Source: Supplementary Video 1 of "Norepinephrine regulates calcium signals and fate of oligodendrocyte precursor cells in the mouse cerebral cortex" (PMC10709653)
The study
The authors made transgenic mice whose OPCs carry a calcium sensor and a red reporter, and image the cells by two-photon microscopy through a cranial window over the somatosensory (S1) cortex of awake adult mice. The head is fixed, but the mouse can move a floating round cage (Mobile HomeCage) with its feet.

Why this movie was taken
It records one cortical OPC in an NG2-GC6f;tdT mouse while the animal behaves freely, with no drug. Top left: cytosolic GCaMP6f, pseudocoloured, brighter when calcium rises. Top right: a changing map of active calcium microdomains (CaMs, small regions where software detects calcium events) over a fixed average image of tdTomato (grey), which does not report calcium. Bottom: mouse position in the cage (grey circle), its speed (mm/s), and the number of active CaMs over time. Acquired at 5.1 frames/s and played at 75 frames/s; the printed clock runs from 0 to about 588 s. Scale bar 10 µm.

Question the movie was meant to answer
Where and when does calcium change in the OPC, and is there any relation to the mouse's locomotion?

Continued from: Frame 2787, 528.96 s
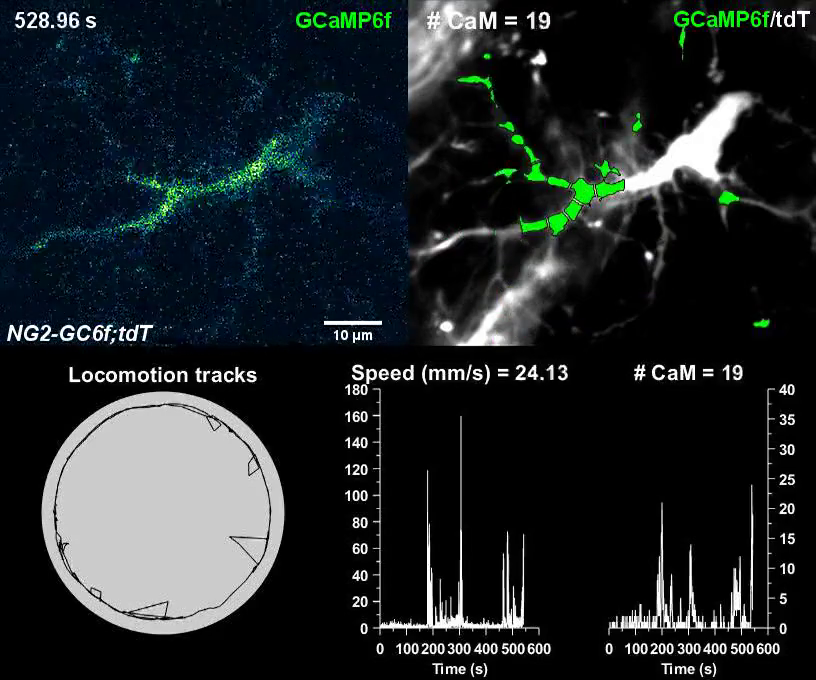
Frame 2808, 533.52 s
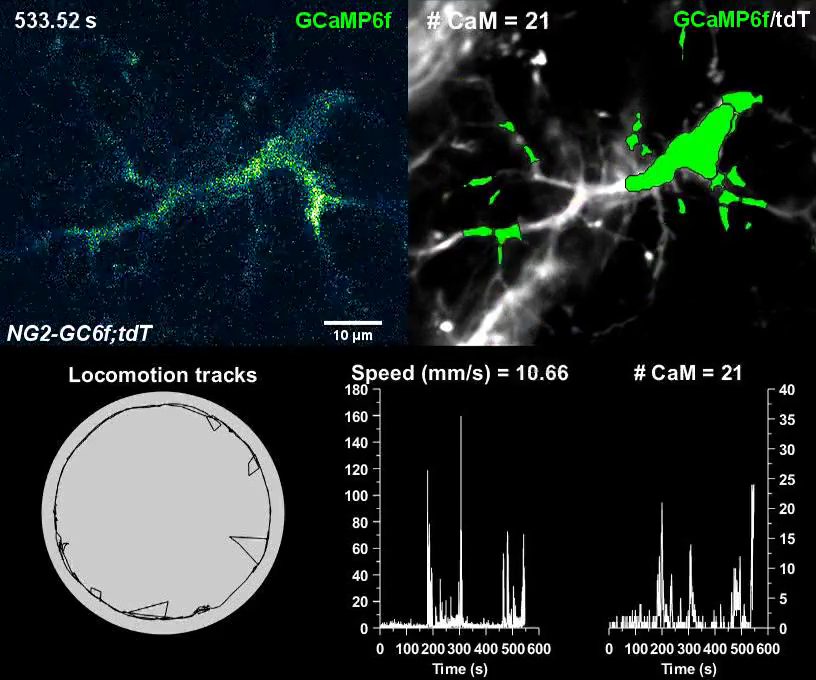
The OPC's calcium response now takes in the whole soma, for the first time at the sampled moments. At 530.10 s microdomains still fill the fork and the primary process leading to the soma, and the thin branch below it has rejoined. By 531.24 s one large domain covers the soma and adjoining process, and it persists to 533.52 s while the fork falls silent. The soma's partial isolation therefore gives way under repeated drive. Calcium or a messenger such as IP3 may spread inward from the process, or the larger soma may simply cross threshold later. In a brain-slice movie from the same study, an alpha-1 agonist with neuronal spikes blocked also recruits processes first and the soma tens of seconds later, so receptor drive alone can produce this order. GCaMP6f in the soma has so far brightened only modestly, so focus shift could contribute.

As the mouse's speed goes from 2.10 to 36.84 mm/s, the upper branch partly reactivates. By 533.52 s the far-side process glows intensely and the thin branch is largely silent, so recruitment keeps moving. The count of 21 understates the spread, because the soma domain counts as one. In other cells, somatic calcium can influence gene expression; this movie cannot test that.

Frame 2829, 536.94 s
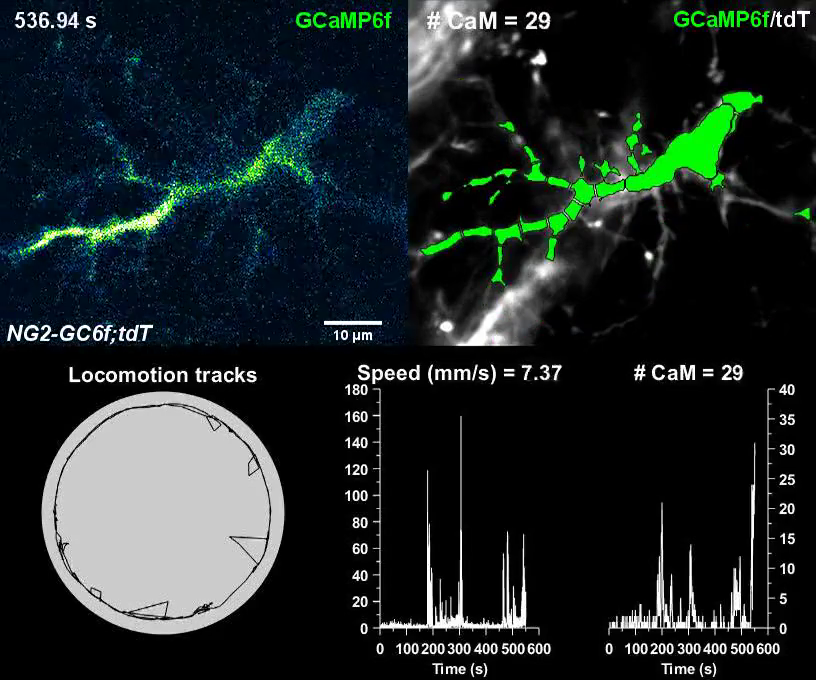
The OPC reaches its widest calcium response so far, now joining soma, primary process, fork and both fork branches, although the mouse has nearly stopped. GCaMP6f in the soma and adjoining process is at its brightest of this response at 534.66-535.80 s, clearly above its level before the soma joined, so the somatic rise is now more than a detection effect. The count trace peaks near 31 just before 536.94 s, with sampled speeds of about 2-11 mm/s, so the response again outlasts the running bursts.

The main fork branch is silent at 534.66 s, has two separate patches at 535.80 s, one near its far end, and glows intensely along most of its length by 536.94 s. The fork itself lights up last, after the primary process and upper branch on either side of it. The branch therefore seems to reignite from its own sites rather than from a wave leaving the soma; regenerative store release probably fills the gaps, though near-synchronous local input could look similar.

The soma domain persists throughout, although its brightness is already easing by 536.94 s, as the far-side process fades within about 3 s and the thin branch below the soma ends silent. Clearance thus differs between compartments, and even this broad response is not uniform.

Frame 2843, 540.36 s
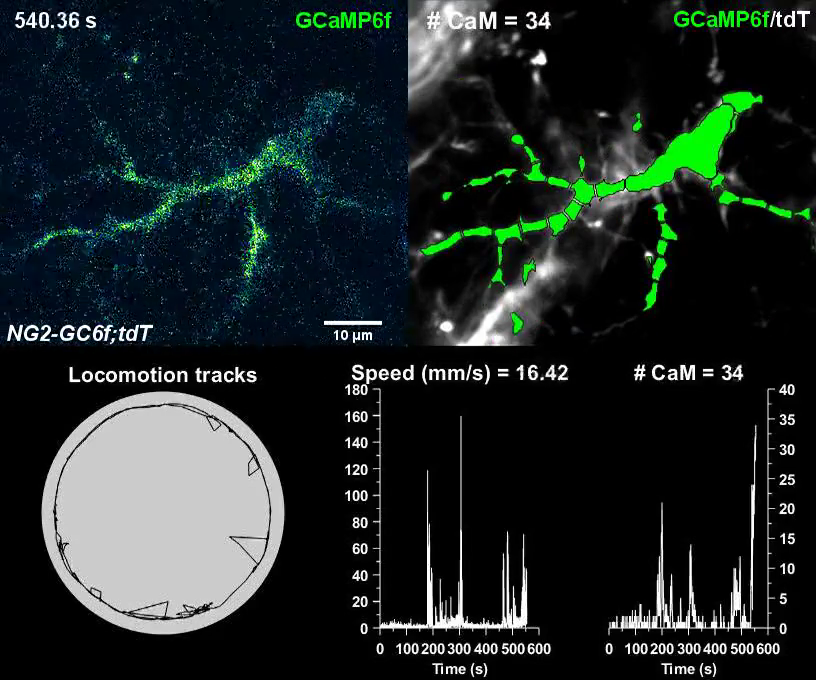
The OPC keeps almost its whole arbor active as the mouse moves again, and the microdomain count reaches 34, the highest so far, with the soma domain still on. Speed reaches 44.80 mm/s at 538.08 s, then falls to 16.42 mm/s. The main fork branch loses most of its intense GCaMP6f signal within about 1 s, and stays dim when the primary process looks bright again, so focus shift alone is unlikely. Its microdomains remain detected, so the count hides this partial clearance.

The thin branch below the soma then reignites after its brief silence. GCaMP6f is brightest distally at 539.22 s and nearer the soma by 540.36 s, repeating the inward shift seen at 524.40-526.68 s and at the start of the first run. That recurrence favours a distal trigger, perhaps with store release passing inward, although sequential local inputs remain possible and the branch fired first midway at 295.26 s. By 540.36 s the far-side process is active again too, so individual branches can recover within seconds. The renewed movement probably adds drive, but the response was already widespread before it.

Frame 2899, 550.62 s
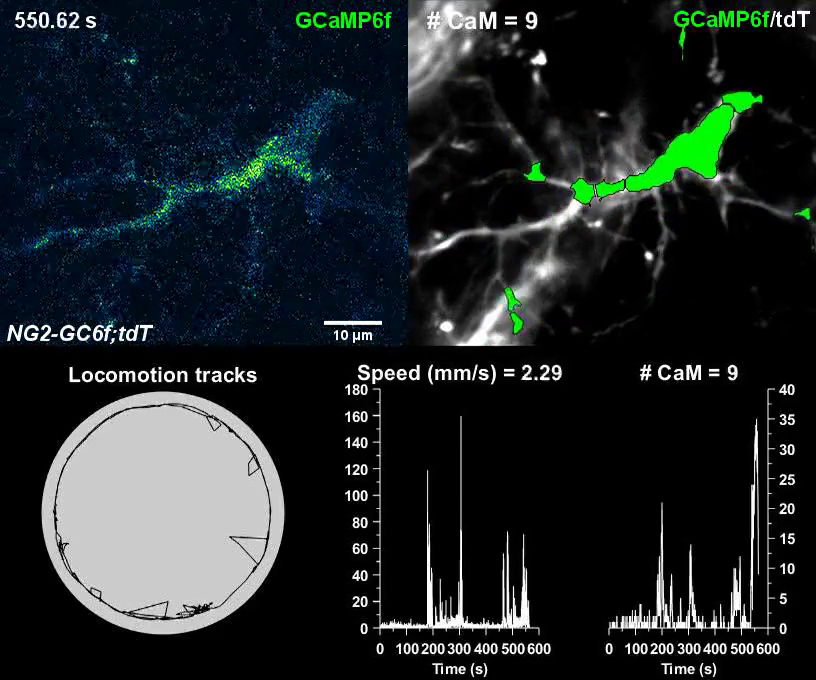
The OPC is now clearing its broad response branch by branch, leaving the soma, the primary process and the fork as the main compartments still active. The count trace peaks near 35 at about 543-544 s, is still 33 at 546.06 s, then drops to nine by 550.62 s. The main fork branch re-brightens briefly at 541.50 s and is mostly silent by 544.92 s, although its side twigs flare at 546.06 s and its far end returns at 548.34 s. The thin branch below the soma alternates between its tip and the part nearer the soma, and only a small proximal patch is left at 549.48 s, so it fades without one clear direction.

The somatic domain persists, but its GCaMP6f fell back most of the way within a few seconds of its peak and now stays only modestly above its earlier level. That low plateau suggests slower final clearance in the soma. Thin processes have much membrane for their volume, so pumps can probably empty them faster; store-operated entry could also sustain the soma, and the software may hold a large domain above threshold longer.

Speed is about 1-20 mm/s, so the decay follows the end of strong running. The remaining distant sites may belong to neighbouring structures.

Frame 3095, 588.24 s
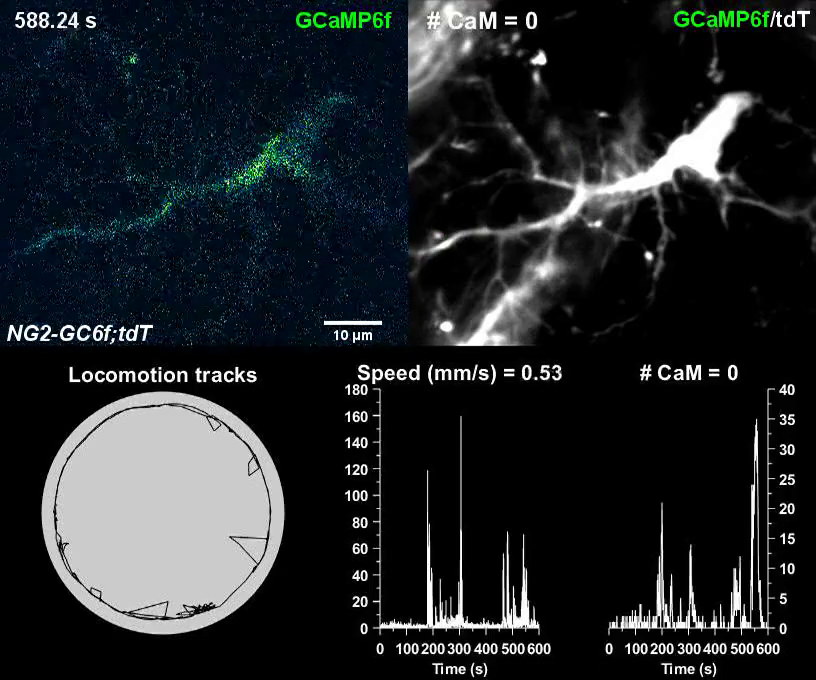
The OPC finishes clearing its largest response and returns to rest while the mouse stays almost still. The soma domain is still on at 555.18 s and gone by 556.32 s, when a primary-process patch, a spot near the base of the far-side process and a few scattered sites remain. The distal thin branch flares once more at 559.74 s, and by 563.16 s no microdomain is active. GCaMP6f in the soma stays fairly bright after its domain ends, so much of that brightness reflects resting sensor in thick cytoplasm.

Single microdomains at the base of the thin branch at 568.86 s and at the far end of the main branch at 570.00 s show that local signalling persists. They come within a few seconds of a late speed peak of roughly 16 mm/s, which brings no larger surge, perhaps because it was weak or the cell was still recovering.

Overall, locomotion bouts usually precede or accompany branch-wide calcium, which outlasts movement and varies in place and size, although the main branch fired once just before movement began. Arousal-linked noradrenaline remains a plausible drive, but one cell without drugs cannot establish cause or effect on fate.

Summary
This cortical OPC handles calcium in semi-independent compartments: single sites fire sparsely at rest, and stronger drive recruits whole branches and eventually the soma. Until about 172 s the mouse stayed put and microdomains numbered zero to about four. A run beginning by 173.28 s recruited the thin branch below the soma, and after a second burst the main and then upper fork branches, with the count peaking near 21 at about 193.8 s. Smaller responses followed movement near 220 and 260 s, and a larger one came at 296-301 s. Sparse activity returned by 387-449 s. The main branch then fired at 450-451 s, just before movement, and two bouts were accompanied by a patchy response from 459 to 483 s. From 522 s, repeated bursts built the largest response: the whole soma joined by 531.24 s, the count peaked near 35 at about 543-544 s, and no site was active at 563.16 s. Noradrenaline acting through store release is a plausible drive, with local receptors, stores or synaptic input probably selecting the branch. In companion movies from the same study, an alpha-1 agonist recruits OPC processes and later the soma in a slice with spikes blocked, and noradrenergic fibres light up with running. Pumps and exchangers presumably restore rest.

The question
The movie answers this partly. Where is clear: mostly in processes, at sites that change between responses (224.58 and 449.16 s), with the whole soma involved only in the last large response (533.52 s). When is also clear: sparse events occur without travel, and the large rises mostly follow movement onset by a few seconds (173 to 177 s, 220 to 225 s, 294 to 296 s, 453 to 459 s). Calcium can outlast running by seconds (191.52 and 536.94 s), and one count of 12 came more than 10 s after the fastest part of a bout (482.22 s). The relation is loose: the fastest run, near 160 mm/s, gave about 14 microdomains, bursts up to about 70 mm/s gave 35, a movement near 491 s gave at most four, and one strong branch event preceded movement (451.44 s). One cell without drugs shows association, not cause, and running may shift focus.

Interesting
First, the soma joined only after closely spaced bouts (531.24 s). The OPC may sum repeated drive until a somatic threshold is crossed, perhaps linking sustained arousal to gene expression. Confidence is moderate for the timing and low for the meaning. Repeated locus coeruleus stimulation at set intervals, with a nuclear calcium sensor, would test it.

Second, the main branch glowed at 451.44 s while the mouse was almost still, about a second before it moved. Arousal, rather than running itself, may be the trigger: noradrenergic and cholinergic axon activity rises before walking (PMC5105162), and in the companion fibre movie many noradrenergic sites also fire together with speed below 3 mm/s. Confidence is low, since this happened once and could be spontaneous. Pupil and noradrenaline-sensor recording with the OPC would test it.

Third, activity in the thin branch shifted from distal to nearer the soma in three responses (near 176, 525 and 540 s), but at 295.26 s it began midway. Distal inputs may start store release that passes inward. Confidence is low to moderate, since sampling about once a second cannot separate this from sequential inputs. Fast volumetric imaging with OPC-specific IP3 receptor deletion would help. The weak reply to the 491 s movement soon after a long response also hints at a refractory period, with low confidence; paired stimuli at varied intervals could test that.

